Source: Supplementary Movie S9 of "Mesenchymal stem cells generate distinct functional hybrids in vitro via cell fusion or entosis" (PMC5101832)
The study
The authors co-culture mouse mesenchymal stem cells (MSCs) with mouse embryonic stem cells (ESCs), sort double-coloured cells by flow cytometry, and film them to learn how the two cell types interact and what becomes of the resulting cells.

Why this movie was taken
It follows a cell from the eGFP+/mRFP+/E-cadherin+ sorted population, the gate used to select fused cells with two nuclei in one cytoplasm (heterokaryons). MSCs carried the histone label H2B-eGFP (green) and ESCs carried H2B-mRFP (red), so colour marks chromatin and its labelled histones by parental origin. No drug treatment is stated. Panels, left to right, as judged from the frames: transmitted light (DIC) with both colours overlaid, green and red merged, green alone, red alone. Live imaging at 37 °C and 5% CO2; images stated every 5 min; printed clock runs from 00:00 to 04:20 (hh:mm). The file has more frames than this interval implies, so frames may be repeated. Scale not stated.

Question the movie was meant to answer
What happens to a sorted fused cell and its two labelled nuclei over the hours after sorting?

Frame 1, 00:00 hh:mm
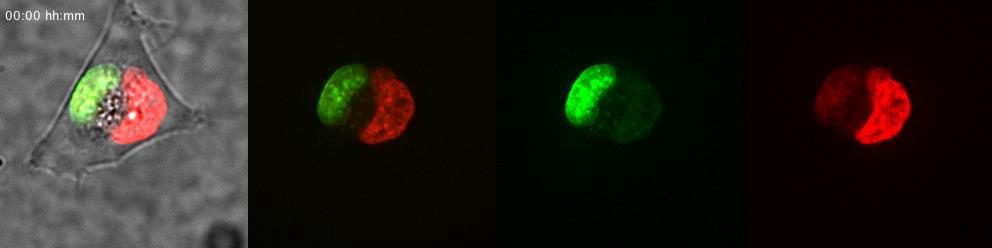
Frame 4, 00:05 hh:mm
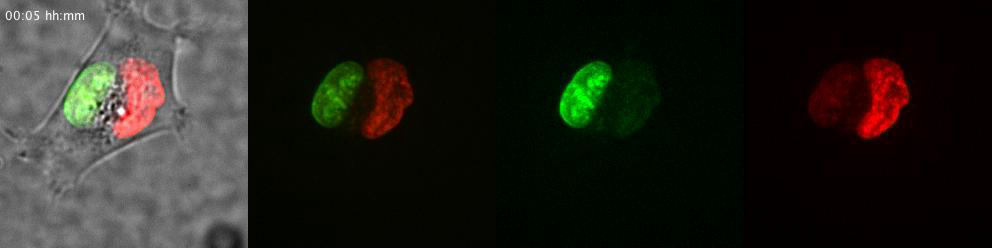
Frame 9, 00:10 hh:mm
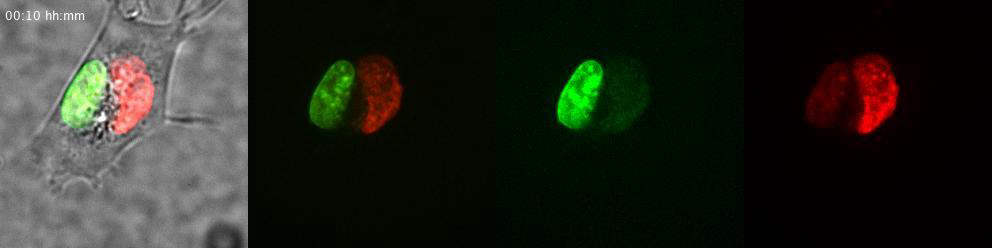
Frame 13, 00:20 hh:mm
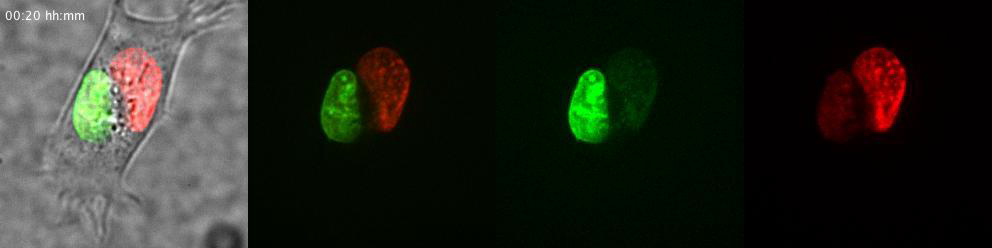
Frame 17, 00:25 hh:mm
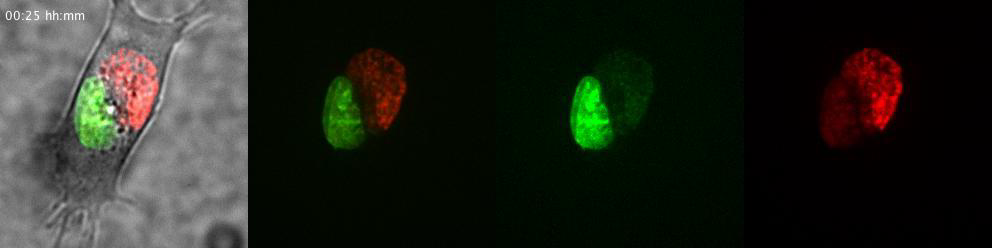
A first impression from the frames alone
The two nuclei orbit each other in one direction, ending with swapped positions. The notes treat staggering, nesting, unpacking and late placement as separate events, but the whole-movie sheets show one continuous turn. The MSC-derived nucleus starts on one flank beside the ESC-derived nucleus (frame 1). It then lies diagonally below it (frames 18-23), end-on (41-50), and past end-on toward the other flank (55-99). By 127-140 it is directly opposite its start, with the ESC-derived nucleus on the flank where the MSC-derived nucleus began. By eye from the panels, the line joining the nuclei turns by at least half a circle, always in the same sense at sampled times. The MSC-derived nucleus keeps its inner face toward the granules, so it appears to co-rotate. The spindle-shaped cell keeps roughly the same long axis through the first half, so whole-cell rotation does not explain the early turn; rolling after rounding could add to the late part. In other cells, nuclei rotate by dynein and microtubules or actin flow, and actin arrays can swirl with a chiral bias. A coupled, persistent orbit around a shared organelle centre in a heterokaryon would be an unusual readout of one merged cytoskeleton. The driver is inferred.

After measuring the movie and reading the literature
Two nuclei circle inside a fused stem cell
In one fused stem cell, the two parental nuclei moved around each other by almost half a circle, in one direction, while the outline of the cell changed direction little; of four fused cells that could be tracked, only this one turned without clear reversals.

What drives the movement could not be tested: the films carry no cytoskeletal label, no inhibitor and no depth information. What can be said concerns the motion itself, and mainly one cell.

After a mesenchymal stem cell fuses with an embryonic stem cell, two nuclei share one cytoplasm. The first reader saw the pair in this dying cell orbit one way until they had swapped sides. Tracking confirms the orbit: the line joining the nuclei turned 217 degrees counter-clockwise on screen, with no backward excursion above 7 degrees. It was stepwise: fast, a pause, fast, then slow.

Not all of this is informative. Around frames 118-126 the cell abruptly rounds, leaves focus and jumps 22 degrees; the last 28 degrees occur in a swollen, fading cell. The defensible turn in the attached cell is about 168 degrees, just under half a circle.

Most of that turn is internal. The cell's long axis changed about 10 degrees, and an edge bleb stayed put through frames 43-108 while the pair turned about 85 degrees. Before the bleb appears, only a noisy outline supports this. The MSC nucleus also spun at the orbital pace, by axis and texture. The ESC nucleus did not clearly do so: its texture had turned 24 degrees when the orbit had reached 76, while still in focus. Both nuclei also lose segmented area in frames 40-60, so some tilt is mixed in. A single rigid rotor is therefore not shown.

Passive alignment with the elongating cell fits the beginning, including the pause. It fails as a full account, because the pair passes through alignment to lie nearly crosswise on the other side. Later shortening of the cell could have helped.

Four of four trackable heterokaryons show swings of at least 80 degrees, but only one of four, this one, turns without clear reversal. S2 first goes back about 32 degrees, then turns about 180 the same way as S9 in a round cell that may itself rotate. S1, a spread cell, turns about 86 degrees the other way and returns; S10 swings both ways. Neither one-way turning nor a chiral bias is a general feature here.

The text and legend use S9 only to illustrate death after sorting, and Figs 2, 3 and 5 plot no nuclear angle. The nearest paper I opened shows fibroblast nuclei turning with actin swirling. What remains new is one example of two parental nuclei circling in a fused cell. The decisive test is centrosome and actin labelling in many heterokaryons, with dynein or myosin blocked.

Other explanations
(1) Passive alignment with the cell axis as the spread triangular cell becomes a spindle. For: the pair starts about 75 deg off, comes within 16-20 deg and pauses (frames 22-32). Against: it crosses alignment at about frames 40-46 and reaches about 84 deg on the other side by frame 118. Sole cause 0.1; contributor, with later shortening and rounding driving the second half, 0.35.
(2) Whole-cell rotation or rolling. Against before frame 118: outline axis and fixed bleb, with the gap in frames 1-40 noted. After 118: rounding, focus loss, a 22 deg jump and drift in a swollen cell. Before 118: 0.07; after: 0.8.
(3) Out-of-plane tilt or focus shift inflating the angle. For: falling areas, 25 deg gain in frames 46-49. Against: the angle changes steadily before and after, and MSC texture spin agrees. Main cause 0.05; contributor 0.4.
(4) Chiral actin swirling. For: S9 and most of S2 turn in the reported fibroblast sense as displayed. Against: S1 clockwise then back, S10 both ways; image handedness unknown. 0.05-0.1.
(5) A dying-cell phenomenon. S9 dies and retracts from about frame 40; no death in S1 within its film, yet its nuclei turn. As the reason for persistence: 0.3, untested.
(6) Drift or splice: fixed ring stable, no splice seen. 0.02.

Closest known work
Nearest opened: PMC6432717 (passages read). Confined fibroblasts whose nucleus rotates counter-clockwise with chiral actin swirling; latrunculin-treated keratinocytes turn clockwise. Same: a nucleus turns with internal cytoplasm. Differs: round adhesive islands, labelled actin, populations of cells, no nuclear pair in the passages read. Left as new: one example of two parental nuclei circling each other in a fused cell.
PMC2819424 (not available to open; known from its title in a reference list): dynein drives nuclear rotation in motile fibroblasts.
PMC3972233 (keyword passages opened): nuclear oscillation in glioma cells without rotation in U87; cites the dynein rotation papers.
PMC2788420 (keyword passages opened): in fusion heterokaryons foreign nuclei recruit centrosome proteins; no rotation in passages returned.
Ten searches found no heterokaryon with co-orbiting nuclei; multinucleate-myotube and older nuclear-rotation papers are largely outside this collection, so absence is weak evidence.

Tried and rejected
Automatic bleb tracking slipped to internal granules, at latest by frame 94; the by-eye montage was used instead. ESC-nucleus texture spin disagreed with the orbit and I first put this down to focus alone; it already disagreed at frame 40, so the rigid-rotor claim was narrowed. Cell-axis segmentation in S1 and S2 was too noisy. S10 angles after about frame 98 are mitotic and unused. A handed reading was rejected on S1 and S10. The sign-flip test says nothing about a population.

